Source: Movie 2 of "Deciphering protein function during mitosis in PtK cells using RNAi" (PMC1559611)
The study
The authors set up siRNA knockdown in PtK cells, flat cultured kidney cells of the marsupial Potorous tridactylus with few, large chromosomes, and use it to test what mitotic proteins do. One of these is MCAK, a kinesin-13 that depolymerises microtubules and is found at centromeres in mitosis.

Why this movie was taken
It is the knockdown example, to be compared with a control siRNA cell (Movie 1) and with cells injected with control IgG or anti-MCAK antibody (Movies 3 and 4). A PtK2 cell transfected with a 21 bp siRNA against P-MCAK is filmed live in a single phase-contrast panel, with no fluorescent marker; chromosomes are followed by their phase contrast and microtubules are not labelled. Imaging was done 70-87 h after transfection, at 36-37.5 °C, with a 40x objective. The methods give one image every 30 s; the frames shown carry no clock or scale bar. The amount of MCAK left in the filmed cell was not measured.

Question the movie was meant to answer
How do the chromosomes behave during mitosis in a cell treated with MCAK siRNA?

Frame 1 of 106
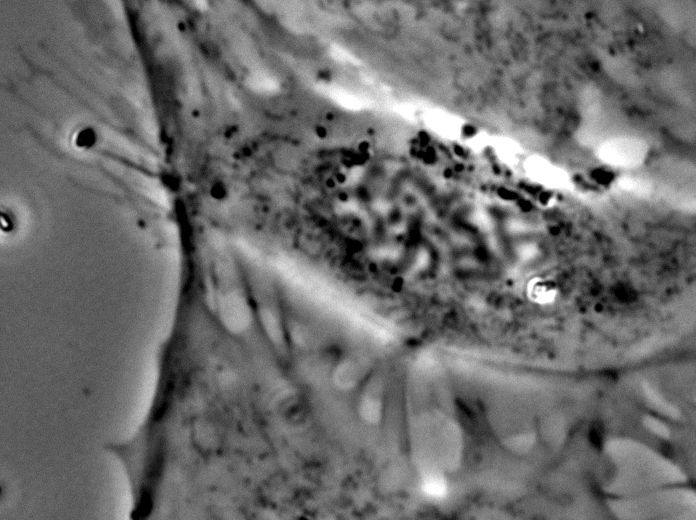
The cell at the centre is a PtK2 epithelial cell entering mitosis, still spread flat among its neighbours, so its few large chromosomes can be followed one by one. Its chromatin has condensed into thick, winding phase-dense threads with clear nucleoplasm-like gaps between them, and no compact nucleolus stands out. The threads still fill a rounded territory bordered by granular cytoplasm and dark droplets, probably lipid or lysosomes, which suggests late prophase or the moment around nuclear envelope breakdown; I cannot resolve a continuous envelope to decide between them. No chromosome has yet been arranged by a spindle.

Normally, once the envelope opens, spindle microtubules capture the kinetochores, and motors and microtubule turnover bring the chromosomes to the equator. Sister chromatids separate when the checkpoint is satisfied. MCAK at centromeres strips tubulin from microtubule ends, and work in other systems indicates that this helps release wrongly attached microtubules and keeps kinetochore fibres dynamic. With less MCAK, one would expect poor alignment, delay or lagging chromatids. The movie tests this through chromosome position alone, since microtubules are unlabelled and this cell's remaining MCAK is unknown. Condensation looks normal, so any defect should emerge after spindle attachment begins.

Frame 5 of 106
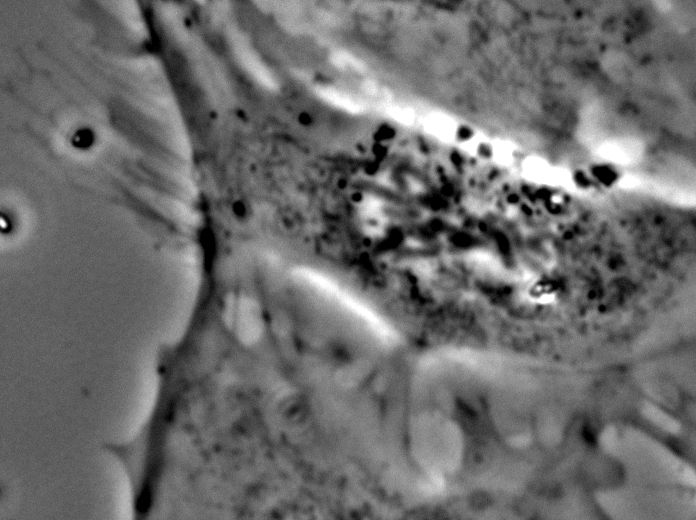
The cell stands at the boundary between late prophase and prometaphase: its chromatin is resolving into separate chromosomes that are beginning to take up an order, which may mean the nuclear envelope is opening. The even coil of threads has given way to rods, many running roughly along the cell's long axis and gathered toward the middle, with clear patches between and below them. Dark droplets lie among or over the rods, so some look thicker than they are. Focus was lost around frames 2–3 and returned at a different level, so part of the change is optical and the moment of breakdown cannot be fixed; the new arrangement persists once focus returns.

If the envelope has opened, microtubules reaching in and starting to pull on kinetochores, probably with motor help, would explain the order, though neither is visible. No metaphase plate exists yet, and scatter this early is normal, so it says nothing about MCAK loss.

The free edge beside the cell has also drawn inward, leaving fine strands that look like retraction fibres; early mitotic rounding could contribute, as could ordinary edge movement.

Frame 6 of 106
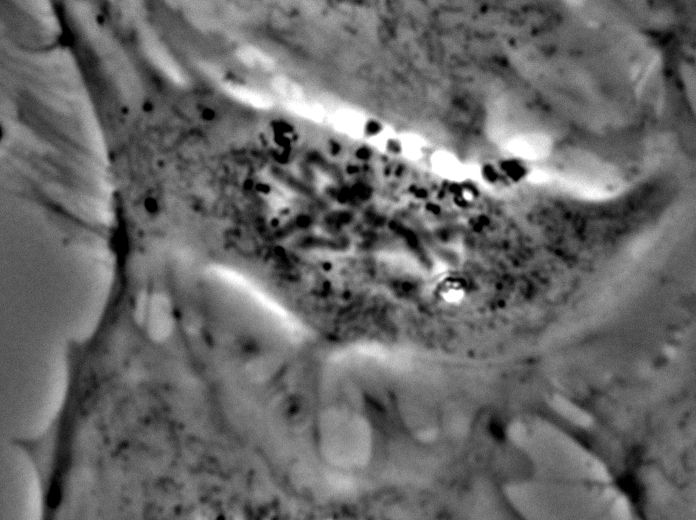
The chromosomes have not yet been gathered by a spindle, and the cell has not visibly changed stage; whether the nuclear envelope is open still cannot be told. The whole field was recentred, so the sideways jump is not cell movement. Measured against the neighbouring cells, the chromosomes have barely moved: the long, bent rod and the central dark group keep their places, and arms still point in several directions with no plate forming. At the stated 30 s per image, such a small change says nothing yet about MCAK loss.

Small dark droplets shifted more than the chromosomes did. One thick block now reads as a rounded droplet beside a thinner arm, so chromosomes are easily judged too thick where droplets overlie them. The droplets' mobility could reflect transport along microtubules or simple jostling in the cytoplasm; phase contrast cannot separate these. The free edge shows no clear further withdrawal.

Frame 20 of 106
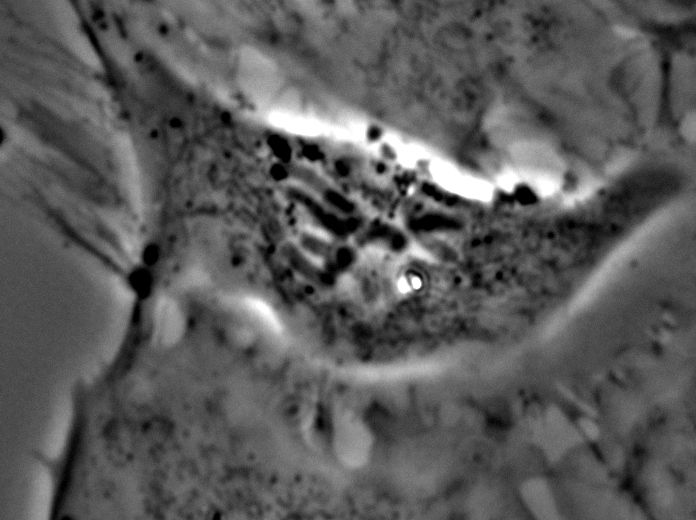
The chromosomes are now moving as a spindle takes hold of them: this is clear prometaphase, reached over about 7 min at the stated rate. The largest step comes between frames 9 and 10, when the crowded rods resolve into separate chromosomes whose curved arms fan out on one side, their inner ends gathered near the middle. Focus changed there too, so part of the step is optical, but the fan persists afterwards. The envelope had therefore probably opened by about 4.5 min, and it may have opened earlier.

The arms then straighten and thicken into short rods, consistent with continued compaction. A finely textured zone lacking large droplets opens below the central chromosomes, with a less distinct one above. Spindles exclude large organelles, so these may be its two halves, with the central chromosomes between them, but I cannot see poles.

Several chromosomes still lie to either side and no compact plate exists, which is normal this early and not evidence of MCAK loss. The lower margin has smoothed and drawn inward with a stronger halo, supporting mitotic rounding.

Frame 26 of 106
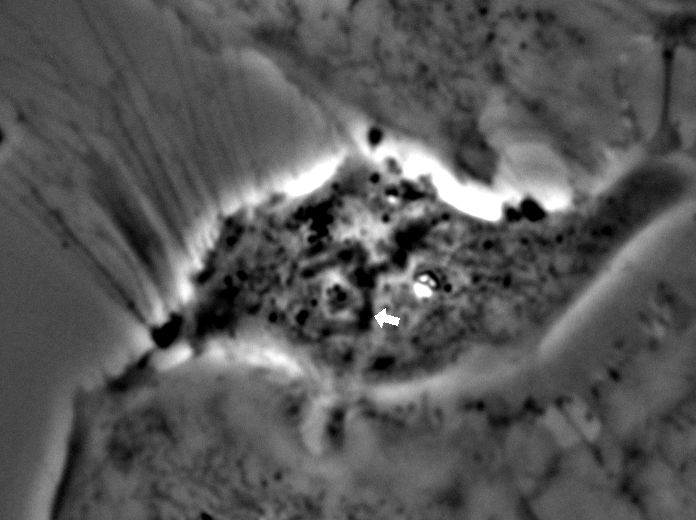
The cell is still in prometaphase, and its spindle is rearranging chromosomes while its edge rounds up. On one flank, the chromosomes' inner ends border the clear zone and their arms trail away. By frame 24 these ends form a rough line, which becomes a short dark column as the arms grow harder to see. This fits kinetochores being pulled in while arms lag, though neither kinetochores nor fibres are visible. Other chromosomes remain clumped across the middle, so no compact plate has formed. Clear areas lie above the clump and beside the column, much as the two zones did at frame 20, so these remain candidates for spindle halves; a further small patch behind the column leaves the poles unassigned. The authors' arrow marks the column, but its meaning isn't given here.

Between frames 24 and 25 the broad flank pulls inward abruptly, leaving straight retraction fibres anchored where it was spread. The neighbouring cells change no more than usual between these images, so this was a fast event in this cell rather than a gap in filming. Adhesions probably gave way under actomyosin tension. Mitotic cells normally round up, so neither this nor incomplete alignment shows an MCAK defect yet.

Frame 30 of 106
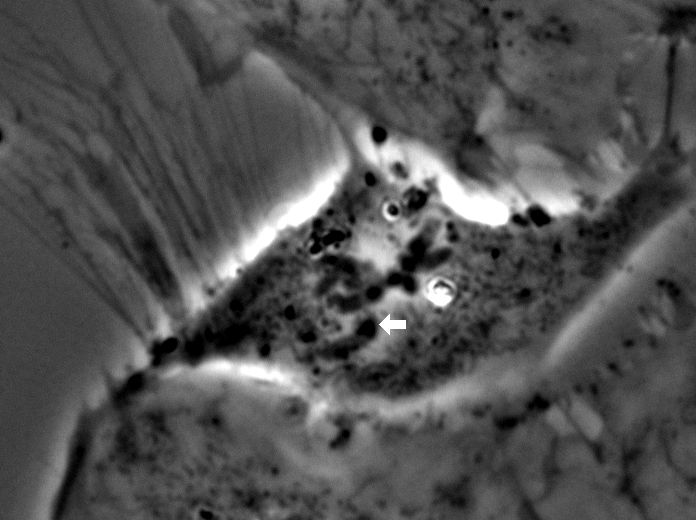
The cell remains in prometaphase, but its chromosomes are becoming a loosely ordered band. Over about 2 min at the stated rate, the central dark masses line up obliquely toward the chromosome marked by the arrow, with clear areas on both flanks. This could be an early equator between two spindle halves, though poles and fibres remain unseen. Several chromosomes still trail to one side, so there is no compact plate.

The marked column was not one structure: it resolves into the inner ends of several chromosomes. The lowest is a long rod whose dark inner end tilts slightly toward the central group while its arm trails outward. That fits a kinetochore leading, but focus changes make the small displacement uncertain.

The free flank smooths into a taut edge by frame 28 and then mostly holds, with retraction fibres persisting; cortical tension has probably balanced the remaining adhesions. Incomplete alignment at this stage still fits normal prometaphase, so MCAK loss cannot be inferred.

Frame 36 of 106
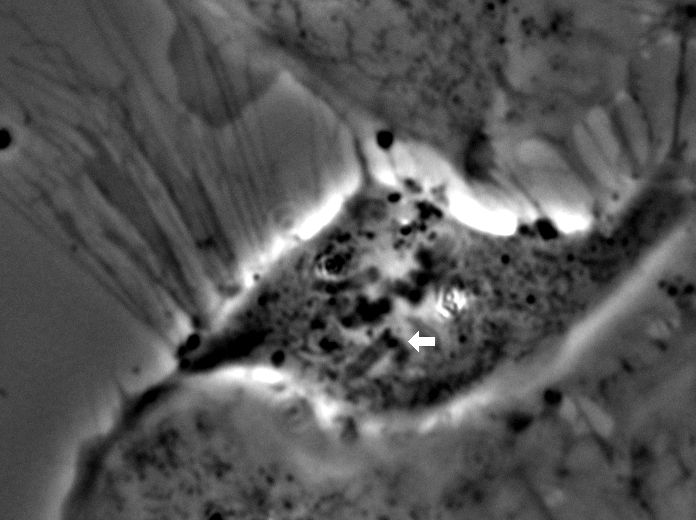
The cell is still in prometaphase, working on chromosomes that have not reached a stable equator. The chromosome at the arrow first drops away from the central group over about 1–1.5 min, its arm swinging sideways, then its inner end turns back so the arm trails obliquely again. Allowing for field drift, it ends no closer to the group than at frame 30. Kinetochores on growing and shrinking microtubules normally oscillate like this, so one short excursion does not show MCAK loss. The dark inner end is knob-like by frames 32–35, and at frame 36 a shorter body lies beside the long rod there. The place marked by the arrow therefore probably holds two neighbouring chromosomes rather than the sister chromatids of one.

The central masses shift and partly separate, then again form a loose oblique band. Focus changes contribute, so I see no clear gain in alignment.

Beyond the free flank, a thin dark sheet spreads among the retraction fibres, probably a neighbour's lamella moving onto vacated substrate, while this cell's edge stays taut.

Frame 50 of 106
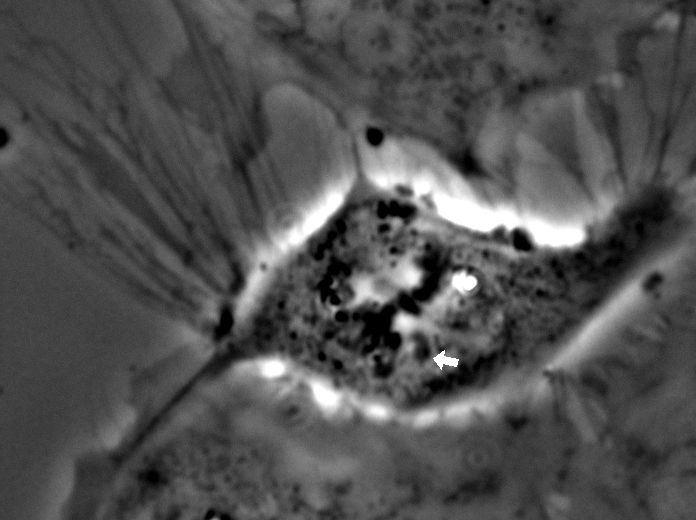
The spindle has now gathered most chromosomes into a fairly compact oblique band, while the marked one stays out: late prometaphase. Over about 7 min at the stated rate, the long rod beside the marked chromosome moves up to the central group by frame 43, and by frames 45–48 the masses almost close into one line. Clear areas on both sides now better support a plate between two spindle halves.

The marked chromosome is clearly separate from the rod by frame 38, as a compact body. It stays isolated to one flank beyond the clear zone, then lies somewhat nearer the band at frame 50, though fainter as focus changes. It may be attached mainly to one pole. Low MCAK could slow correction of such an attachment, but normal PtK cells often have late-aligning chromosomes too.

The process that reaches toward the free flank thins to a strand as rounding continues; the cell's opposite end is still a broad tail.

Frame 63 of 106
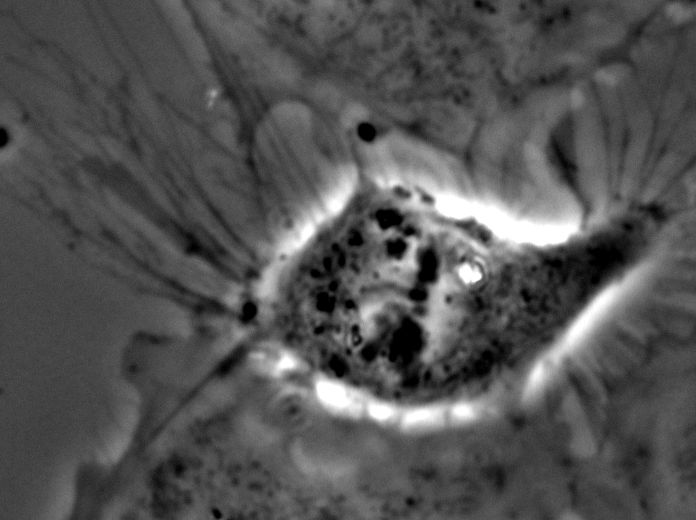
The last clearly outlying chromosome joins the equator, bringing the cell to metaphase or very close to it. Following the arrow, the marked chromosome moves from its isolated place on the flank to the edge of the central group between frames 50 and 52, about 1 min at the stated rate, and by frame 54 it can no longer be told apart from the group. After such a long stay outside, this quick move fits a kinetochore gaining attachment to the far pole, or being carried in by motors along a neighbour's fibre. Either way, congression still works with whatever MCAK remains.

From frame 57 the chromosomes form a narrower column, which swings from oblique toward crosswise to the cell's long axis, probably as the spindle rotates. A smooth, faintly streaked zone beside it looks like one half-spindle. The plate is still uneven, with a heavy lower mass and spaced chromosomes above, and no sister separation is visible. Late alignment alone does not establish an MCAK defect.

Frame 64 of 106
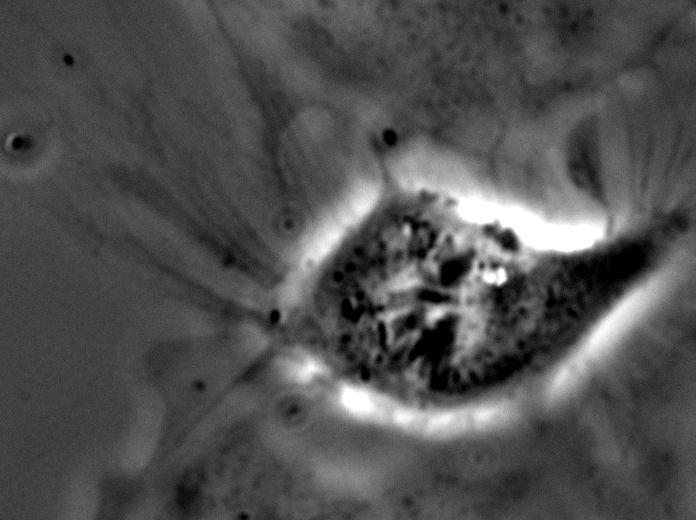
The cell is still at or near metaphase: its chromosomes hold the equator and no sister chromatids have parted. Measured against the cell's edges, which shifted with the whole field, the upper, middle and lower chromosome groups stay where they were. Focus has also moved, probably higher into the rounded cell, since the retraction fibres on the substrate blur, so their new shapes mostly reveal another level of the same plate.

At this level the middle chromosome lies as a short rod across the plate, and the lower mass sends oblique, arm-like projections into one half of the spindle. PtK chromosomes are long, so arms commonly hang out of a plate while kinetochores sit at the equator. Smaller dark rods farther out on that side could be arms, droplets or an unaligned chromosome, so full alignment is less certain than I implied at frame 63. One refocused image does not reveal an MCAK defect.

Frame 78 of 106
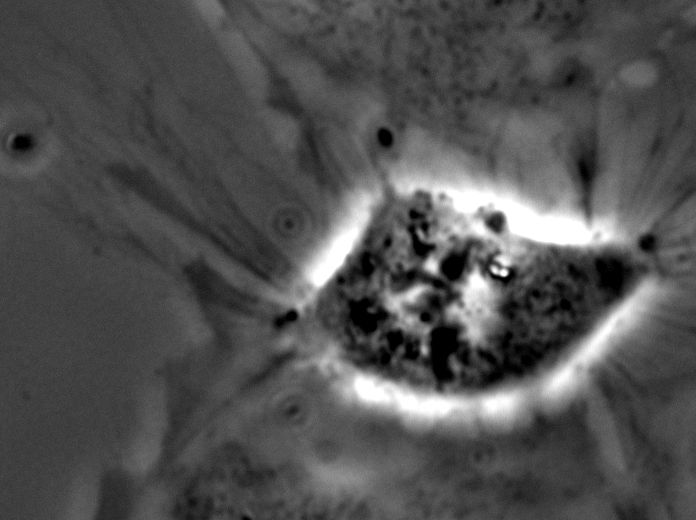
The cell is holding in metaphase: its spindle keeps the chromosomes at the equator, and no sister chromatids have parted for about 7 min at the stated rate. The plate keeps shifting internally. The middle chromosomes join the upper mass, reappear as short blocks and fade again, probably a mix of kinetochore oscillation and focus. Meanwhile the lower mass draws in its oblique arms and becomes a narrow column by frame 76. The clear half-spindle on the tail side persists. The small outlying rods I worried about at frame 64 now look like rounded droplet clusters, so they were probably not chromosomes.

The marked chromosome joined roughly 13 min ago. In the study's two filmed control cells, anaphase began about 10 and 18 min after the last chromosome came in, if those movies also run at 30 s per image, so this wait is not yet evidence of delay or an MCAK defect.

The cell's tail retracts to a blunt end, leaving retraction fibres and a dark bead outside, so rounding continues through metaphase.

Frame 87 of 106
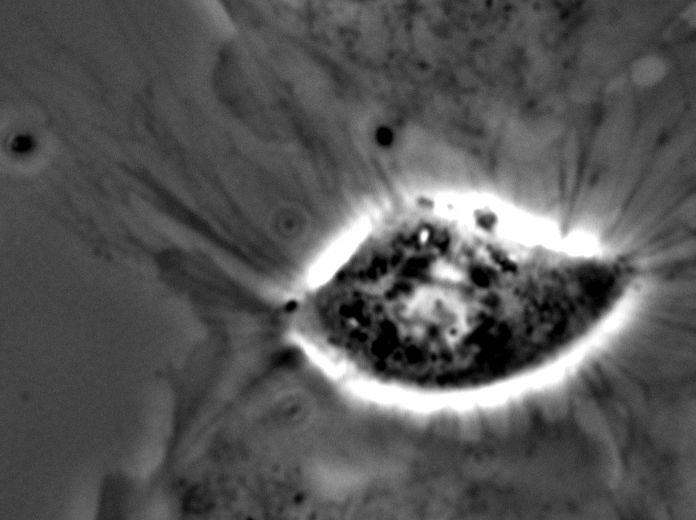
The cell has entered anaphase: its sister chromatids part and are drawn toward opposite poles. The plate is still single at frame 81; by frame 82 its lower column has split lengthwise into parallel bars and its upper mass has broadened, and by frame 84 there are two groups with a clear gap. The gap widens quickly to frame 85, then more gradually. So abrupt a switch, within 30 s at the stated rate, fits cohesin cleavage by separase once the checkpoint is satisfied, followed by kinetochore-fibre shortening and perhaps pole separation.

Anaphase began about 15 min after the marked chromosome joined the plate, so the late alignment did not lead to prolonged arrest. In other cells, MCAK loss modestly raises the number of lagging chromosomes (PMC11870468). Here I see no clear laggard, although a thin grey bar spans the gap between the two sets from about frame 85, probably chromosome arms still trailing or overlapping, and a small dark body, perhaps a droplet, lies in the midzone. Droplets obscure the group away from the tail.

The cell tapers into a smooth lens as its tail shortens, with no furrow yet.

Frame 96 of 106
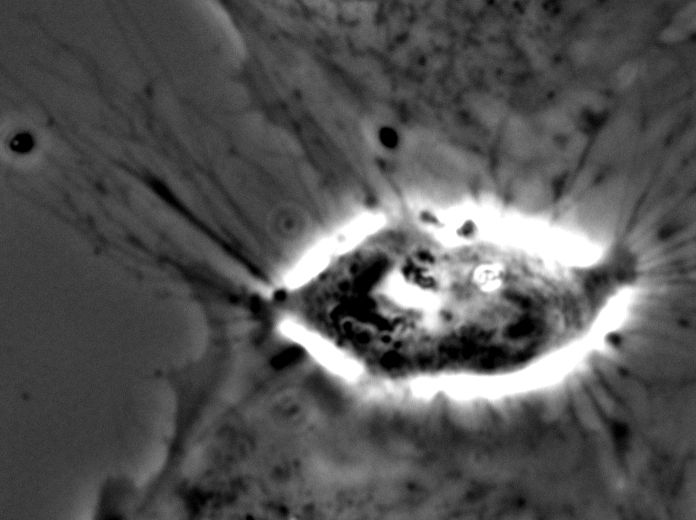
The cell is in late anaphase, carrying its two chromatid sets farther apart without a clear laggard between them. Over about 4.5 min at the stated rate, the tail-side set moves steadily outward, while the other set, blurred by droplets, shifts outward mainly after frame 92; the clear midzone widens while the cell's length barely changes. Kinetochore-fibre shortening, spindle elongation or both could do this; unseen poles prevent me from separating them.

The bar across the gap still joins both sets at frame 89. By frame 90 it ends short of the set away from the tail and projects from the tail-side set with other streaks, and these have largely gone by frame 93. This fits trailing chromosome arms coming free and being drawn in, rather than a lasting chromatin bridge, though focus was also changing. A shorter rod beside the other set fades similarly. The tiny midzone body persists but is probably a droplet. Residual MCAK, or other depolymerising activities, is evidently enough for segregation here; this does not exclude subtler defects.

The cell's sides flatten and its tail stays tapered, but no definite cleavage furrow has formed.

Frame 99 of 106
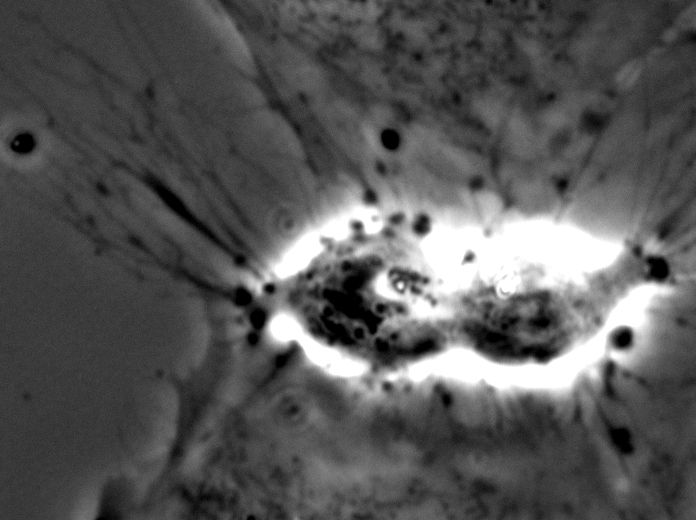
The cell has started cytokinesis: its cortex is pinching inward between the two separated chromatid sets. The lower side is nearly smooth at frame 96, shows a shallow dent by frame 98 and a clear notch by frame 99, about 1.5 min in all at the stated rate. The opposite side also draws inward, though its strong halo hides the exact outline. Signals from the midzone and astral microtubules normally activate RhoA there, assembling an actomyosin ring; neither is labelled here.

As the furrow deepens, phase-dense round bodies appear and change shape within 30 s near both ends of the cell, with smaller ones along its sides. These are probably blebs: contraction raises cytoplasmic pressure, which pushes membrane out where the cortex is weak. Some could instead be swellings on retraction fibres.

No chromatin is clearly caught in the furrow's path, although droplets and halo limit that view. The cell therefore reaches cytokinesis without an obvious block attributable to MCAK siRNA.

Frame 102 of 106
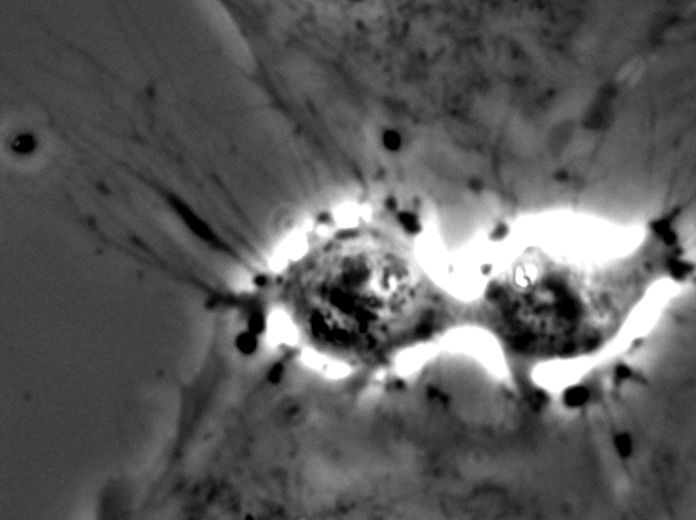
The cell's contractile ring is closing quickly, turning the shallow furrow of frame 99 into a narrow neck between two rounded daughters. Both sides now draw inward: the side previously hidden by halo is clearly a deep cleft by frame 101, and the steepest narrowing falls between frames 100 and 101, slowing by frame 102. This fits myosin II sliding and shortening actin, while the neck increasingly compresses the midzone microtubules, which are not visible here.

The neck looks evenly grey, with no dark thread crossing it, so no chromatin bridge is evident. The dark mass in the tail-side daughter becomes rounder, but droplets and chromatin cannot be separated there, so nuclear reformation cannot be claimed.

The blebbing reading gains support: a large round body on the other daughter's shoulder swells by frame 101 and is much smaller 30 s later, fitting cortex reassembly and retraction. A thin process extends from the tail-side daughter beside the furrow, probably early respreading or a retained adhesion.

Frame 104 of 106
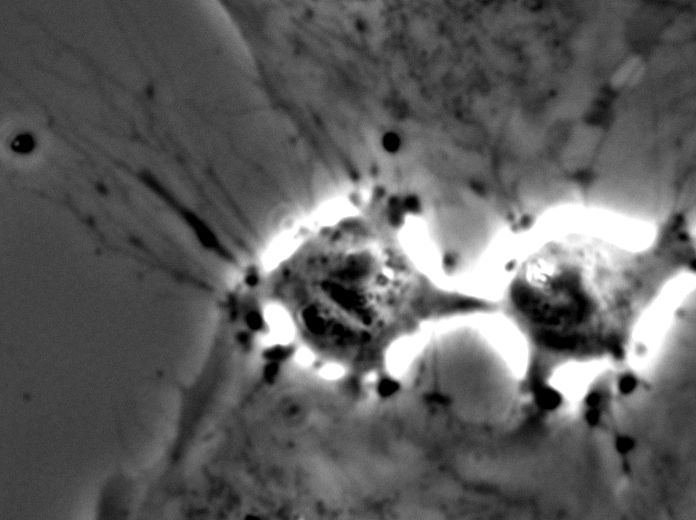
The contractile ring has nearly finished ingression, leaving the daughters joined by a thin intercellular bridge. The broad neck of frame 102 narrows from both sides and tapers to its thinnest point beside the tail-side daughter. That daughter shifts outward while its sister stays nearly in place, so the bridge also lengthens, perhaps helped by the daughter pulling on its remaining adhesions.

A dark wedge now runs along part of the bridge, probably midzone microtubules and cytoplasm squeezed into a dense bundle. A trapped chromosome arm could look similar, but the wider neck was evenly grey at frame 102 and the wedge fades before the narrowest point, so chromatin is less likely. Abscission, which usually comes much later, is not visible.

Blebbing continues: a round body appears on the free-flank daughter's shoulder at frame 103 and is gone 30 s later. The tail-side daughter's process persists, now ending in a dark knob, which could be a bleb, so respreading remains uncertain. Cleavage itself is proceeding despite MCAK siRNA treatment.

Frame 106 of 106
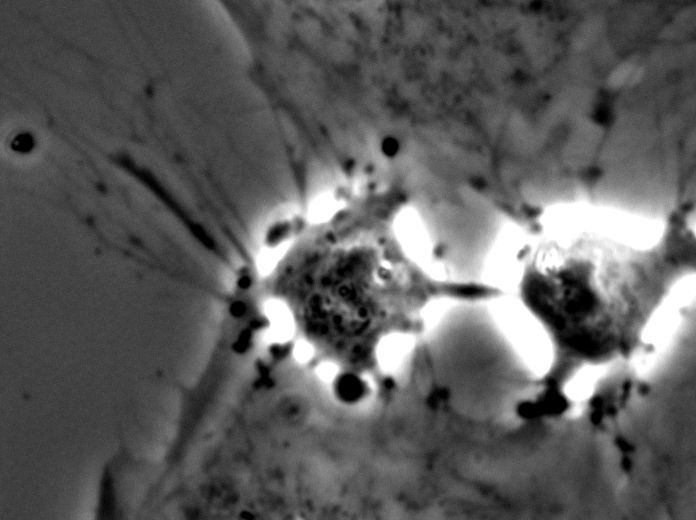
The daughters are now joined only by a slender bridge, in which a midbody is probably forming. Over about 1 min at the stated rate, the asymmetric wedge of frame 104 becomes a dark spindle shape, thickest mid-bridge and tapering at both ends, as expected when the ring compacts antiparallel midzone microtubules. That makes trapped chromatin less likely. The pale stretch beside the tail-side daughter is probably halo over a thin bridge, not abscission.

Blebs still come and go: a large one at the free-flank daughter's outer end lasts a single frame, then another swells on its side. The tail-side daughter's knobbed process becomes lobed, favouring blebs there. A dark strip lengthens outward along the free-flank retraction fibres, but it already lay there and reached about as far before anaphase, so it is poor evidence for respreading. That daughter's dark masses turn grainier, but focus and droplets prevent me from calling decondensation.

Overall, this siRNA-treated cell aligned one chromosome late, yet segregated without a clear laggard and cleaved. With MCAK unmeasured and one cell filmed, a mild defect remains possible.

